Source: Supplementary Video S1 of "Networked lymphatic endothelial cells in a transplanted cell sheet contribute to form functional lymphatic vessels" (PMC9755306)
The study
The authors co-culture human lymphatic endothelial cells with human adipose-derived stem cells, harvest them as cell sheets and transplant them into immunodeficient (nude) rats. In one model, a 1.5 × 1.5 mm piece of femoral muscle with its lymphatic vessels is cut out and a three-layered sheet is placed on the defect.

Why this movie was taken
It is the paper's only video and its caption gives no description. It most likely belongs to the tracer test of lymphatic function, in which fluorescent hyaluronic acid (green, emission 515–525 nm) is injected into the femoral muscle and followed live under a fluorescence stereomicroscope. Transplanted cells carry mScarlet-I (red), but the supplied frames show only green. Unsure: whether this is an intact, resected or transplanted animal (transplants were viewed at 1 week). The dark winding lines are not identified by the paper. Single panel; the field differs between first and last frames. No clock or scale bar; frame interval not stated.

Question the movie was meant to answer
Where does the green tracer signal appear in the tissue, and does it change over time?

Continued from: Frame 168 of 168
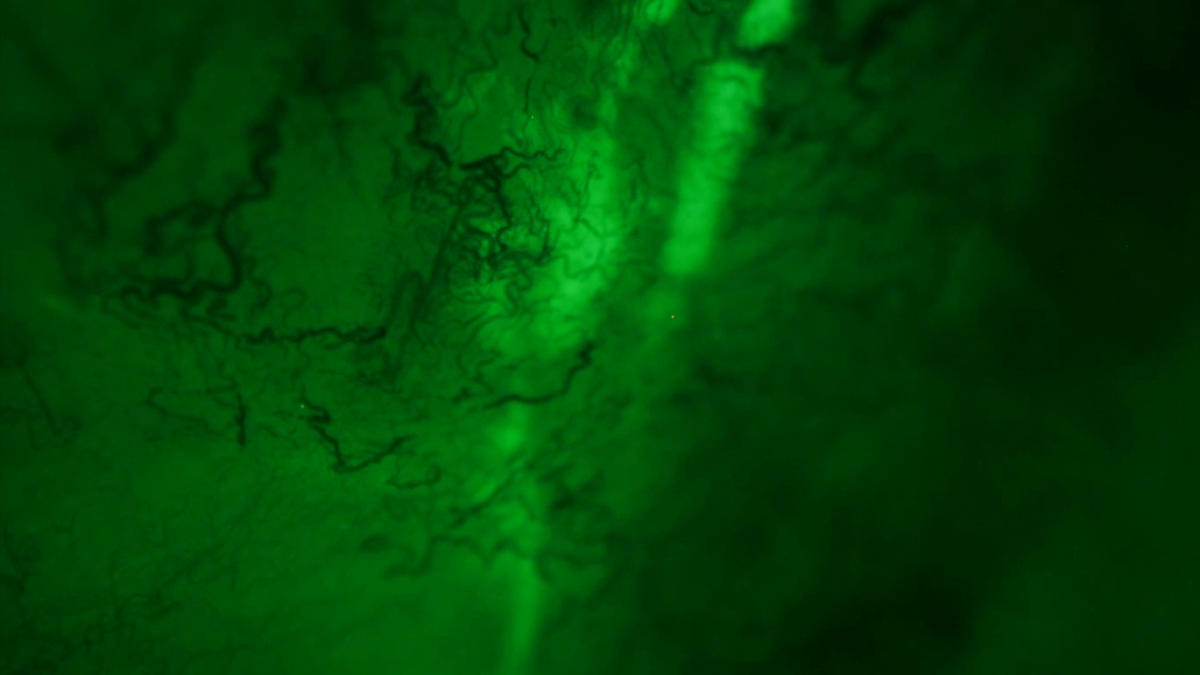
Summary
Muscle returns surplus tissue fluid and large molecules through lymphatics, and most hyaluronan released from tissue matrix leaves by this route (PMC8561002). The fluorescent polymer therefore tests whether such a route is open. Times are frame numbers, as the interval is unknown; nearly half the frames simply repeat the one before.

At frames 3–9 the tracer sat in one blunt streak. By frame 30 it had run down a narrow channel and turned sideways. By frame 66 the turn had become a fork, with one limb going straight on and the other leading toward a patch, later a wedge, beside the larger dark vessel. Further pushes by frames 72, 89 and 105 extended the routes, separated by stalls. Between frames 89 and 105 the channel upstream of the fork dimmed to about half its excess over the muscle while the far ends filled, so tracer moved forward faster than it was replaced.

By frame 135 tracer had passed the end of the band beyond the wedge, and the straight limb's front had filled further. By about frame 149 the faint trail ahead of that limb had brightened too, while nearby muscle did not. That trail already ran past a crossing vessel at frame 111, so it filled further but cannot be said to have lengthened. Bursts along confined paths indicate pressure-driven flow. Presumed blood vessels stayed dark above the tracer, and no wall contraction was seen.

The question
The movie answers this partly. Tracer appears in a narrow channel that forks into two roughly parallel routes beneath the superficial vessels, not throughout the muscle. It changes over time: frame 3 shows one streak, frame 45 a bend and sideways limb, frame 74 a longer straight limb and wedge, frame 91 a band beyond the wedge, frame 105 a broad front on the straight limb, and frame 168 a fuller band with a dim segment past it and a brighter trail. Changes in field, zoom, focus and light prevent measurement of speed or of clearance from the tissue. The movie does not establish whether the routes are lymphatics or spaces between muscle bundles, nor whether the animal was intact, resected or transplanted.

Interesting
1. Tracer advances in bursts with pauses, apart from slower filling at the end. This could reflect injection pressure, limb movement or lymphatic pumping. I am fairly confident of the bursts, because differing images on either side show no advance, though omitted recording could exaggerate them; the cause is open. Fixed-focus, time-stamped imaging with logged infusion pressure, before and after blocking lymphatic contraction, would test it.

2. A gap persists between the band and its dim continuation (frames 135–168), at two focal depths. It could be a valve or a fibrous partition between muscle bundles. I am confident it persists, but not of its identity. Optical sectioning, then staining the same site for LYVE-1, podoplanin, PROX1 and laminin, would help; lymphatic valves stand out by raised PROX1 reporter signal in mice (PMC4785392), so high PROX1 at leaflets would favour a valve.

3. The two routes are joined by a sideways limb that lost most of its tracer by frame 73 and refilled by frame 82, starting from the fork. It may be a cross-link sharing flow when resistance changes. Normal rat hindlimbs do have a connection between superficial and deep medial lymphatics, with several lymphatics beside an artery and vein (PMC8668128), but nothing here shows that this is the same structure. I am moderately sure of the connection, less of its function. Brief occlusion of either route while following tracer in the other would test it.

